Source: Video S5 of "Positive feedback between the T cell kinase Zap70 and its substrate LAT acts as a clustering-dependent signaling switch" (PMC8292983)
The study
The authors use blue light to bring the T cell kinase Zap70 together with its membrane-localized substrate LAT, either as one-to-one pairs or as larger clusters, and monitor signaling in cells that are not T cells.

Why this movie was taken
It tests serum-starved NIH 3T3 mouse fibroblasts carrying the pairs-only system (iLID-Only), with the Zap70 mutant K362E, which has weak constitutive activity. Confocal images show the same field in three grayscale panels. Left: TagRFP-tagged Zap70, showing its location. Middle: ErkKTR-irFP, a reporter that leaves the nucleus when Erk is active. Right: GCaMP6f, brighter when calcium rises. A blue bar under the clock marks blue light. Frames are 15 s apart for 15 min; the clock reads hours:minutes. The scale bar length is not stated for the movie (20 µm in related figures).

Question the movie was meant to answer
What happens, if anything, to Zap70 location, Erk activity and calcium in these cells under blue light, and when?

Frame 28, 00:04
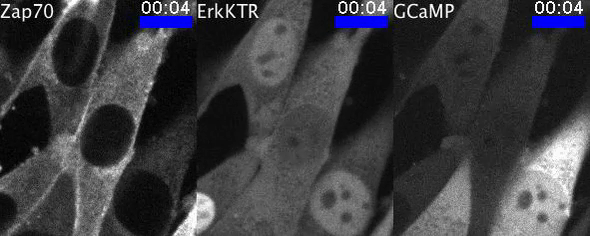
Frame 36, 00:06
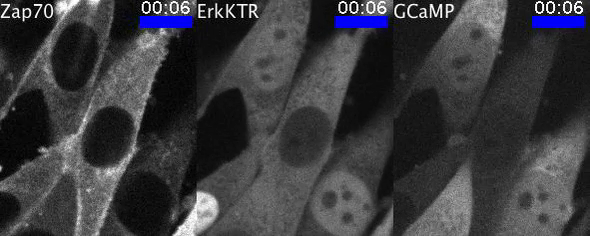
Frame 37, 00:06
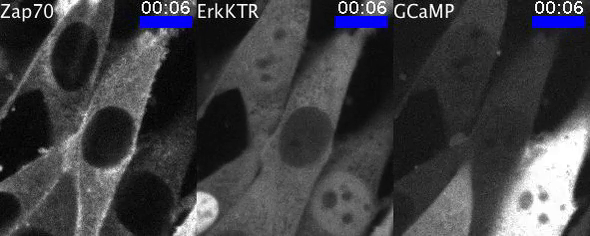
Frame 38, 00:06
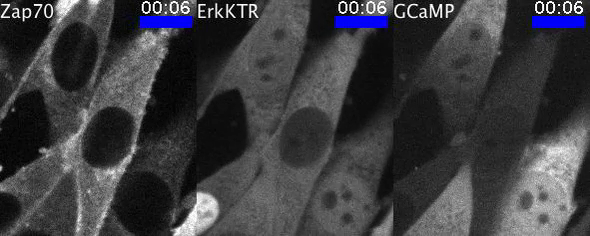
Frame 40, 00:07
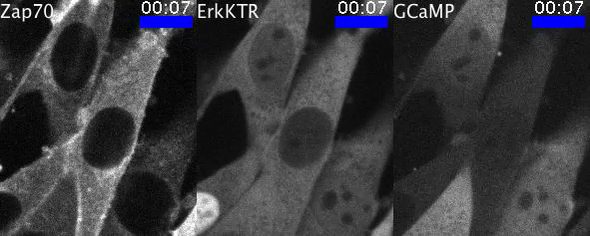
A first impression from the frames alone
Calcium rhythm shifts from fast and irregular to slower and regular around the time Erk turns on. Seen: early surges and rebounds are irregular and large, with highs about 30 s apart at frames 37, 39 and 41. From frame 50 the surges fall at 50, 55, 59, 64 and 69, or every 60-75 s, with near-resting gaps. The last surge is lower than the one before. This cell's ErkKTR leaves the nucleus around frames 35-41, near the transition. Known: oscillation frequency can follow IP3 level and store refilling. Inference: Erk-dependent feedback, PLC-gamma desensitization or partial store depletion could slow the rhythm.

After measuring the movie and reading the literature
Light-triggered calcium bursts settle into slower spikes
In one fibroblast, light-triggered calcium first stayed high and fluctuated quickly and then settled into separate spikes about 70 seconds apart near the time Erk turned on; four other cells leaned the same way, but whether Erk causes the change is untested.

What is missing comes first: no test of Erk's role can be run on these films. There is no MEK inhibitor, and 15 s sampling cannot resolve the early calcium phase. The one indirect test available, timing, did not favour Erk.

The calcium pattern in the lower-right fibroblast does change. After about 4 minutes of light its GCaMP signal jumps and stays well above rest through frame 44; from frame 50 it shows separate spikes at frames 50, 55, 59, 64 and 69, mostly with returns to or near rest between them. Peak spacing goes from about 34 to 69 s. Nuclear and cytoplasmic regions agree on every peak, and the changes do not follow the middle cell, the bright wedge, Zap70 or ErkKTR; an opposite-sign correlation of -0.44 with the upper-left cell is unexplained.

"Fast rhythm" goes too far: 30 s is the shortest spacing that can be seen, and several early cytoplasmic peaks clip. The safer description is a raised, unresolved phase followed by discrete spikes. The later 70 s spacing is more credible but rests on few intervals, and very brief spikes could be missed.

Splitting each record at Erk half-export, spacing is longer later in 5 of 5 cells that kept spiking: two here and three in the movie identified as wild-type clusters (the far-left cell has no Erk measure and one late interval). Singly, 2 of 5 reach p<0.05, and only the lower-right cell survives correction. The upper-left cell stays irregular, two clustered cells start with a 75 s interval, and the middle cell nearly stops instead of slowing. The pairs-only control shows no spikes.

Erk export is close in time, but both outputs follow one light step. Relative to 10% KTR export the shift falls from 5 frames before to 7 after; aligning to Erk is no tighter than aligning to calcium onset or light, in four cells. In HeLa, acute MEK inhibition did not alter histamine-evoked oscillation. Run-down of PLC/IP3 signaling would explain the pattern without Erk: PKC-dependent desensitization ends oscillations in mast-line cells, and HEK cells show plateaus, fast oscillation on a raised baseline and slower spiking. Which mechanism acts here is untested.

The source reports repeated spikes, and Figure 2B plots mean calcium that peaks at 5-6 min and falls as Erk rises. For K362E it shows only areas under the curve. What remains new is a within-cell change in spacing, a small case of a known kind.

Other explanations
1. Erk-dependent feedback slows the rhythm (about 10%). The decisive test, a MEK inhibitor before light, cannot be run on these films. The weaker test, alignment, did not favour it: the switch falls +7, +1, 0 and -5 frames from 10% KTR export in LR, UL, R and L; SD 4.9 frames aligned to Erk, 3.4 to calcium onset, 4.0 to light. Four cells cannot decide, and KTR lags Erk. For: in MID export is early (10% at frame 26) and its main calcium event ends by about frame 24-25, then near silence. Against: acute U0126 did not affect histamine-induced oscillation in HeLa (different cell and receptor).
2. Two independent responses to one light step that happen to overlap in time: compatible with the best explanation and the default reading of the timing.
3. Aliasing at 15 s (about 10% for the late rhythm; likely for the early one). Simulated true periods of 19-20 or 37-38 s can look like 60-75 s if spikes decay with tau 6 s or less, not with tau 10 s. Some spikes fall to rest within one frame, so brief ones could be missed; against this, frames 59-61 and 69-71 stay raised and ramps precede frames 50 and 55.
4. Clipping, flicker or drift as the cause: not supported.
5. Blue light alone: the one control movie shows no calcium spikes. Its three regions have SD 0.8, 1.5 and 3.4 grey levels; the last is a slow or edge variation that I did not resolve.

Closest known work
Nearest opened: PMC8292983 (source; passages, Figs 2 and 3): same cells, repeated spikes and a falling mean calcium signal. Left as new: only the within-cell change in spacing, in 5 cells.
Nearest for the pattern: PMC12341962 (passages opened): HEK293 lacking STIM1/2 show plateaus, fast oscillation on a raised baseline, slower baseline-separated oscillation, and a shape change within one series, modelled through total calcium and IP3 turnover. Differs in cell, agonist and direction (thin to broad).
PMC4067216 (passages opened): PKC-mediated leukotriene-receptor desensitization runs down calcium oscillations in mast-line cells. Different receptor, no Erk reporter.
PMC4580325 (passages opened): 24-48 h MEK inhibition lowers store content and calcium peaks in HeLa; acute U0126 does not affect oscillation.
PMC11554583 (passages opened): GCaMP6f with ErkKTR in H1650 cells; no light-triggered switch in passages read.
PMC12373179 (passages opened): stochastic IP3 spiking model for HEK293 with slow negative feedback; no Erk in passages read.

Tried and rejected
Rejected as causes: lamp flicker, focus and Zap70 co-variation, clipping (nuclear region gives the same peaks), duplicated frames (only 1-11), noise (rest SD 1.9 against late spikes of about 70-120 units above base).
Not rejected: aliasing.
Dropped claims: 'fast 30 s rhythm' (sampling limit); 'rhythm becomes regular' as a general rule (CV falls in 4 of 5 cells, few intervals each; UL does not); Erk timing as evidence of cause.
Side observation: a cell cut by the left edge exports KTR from about frame 40 while GCaMP in that edge region stays near 29-33, so visible calcium spikes may not be needed for Erk export; one cropped, dim cell only.

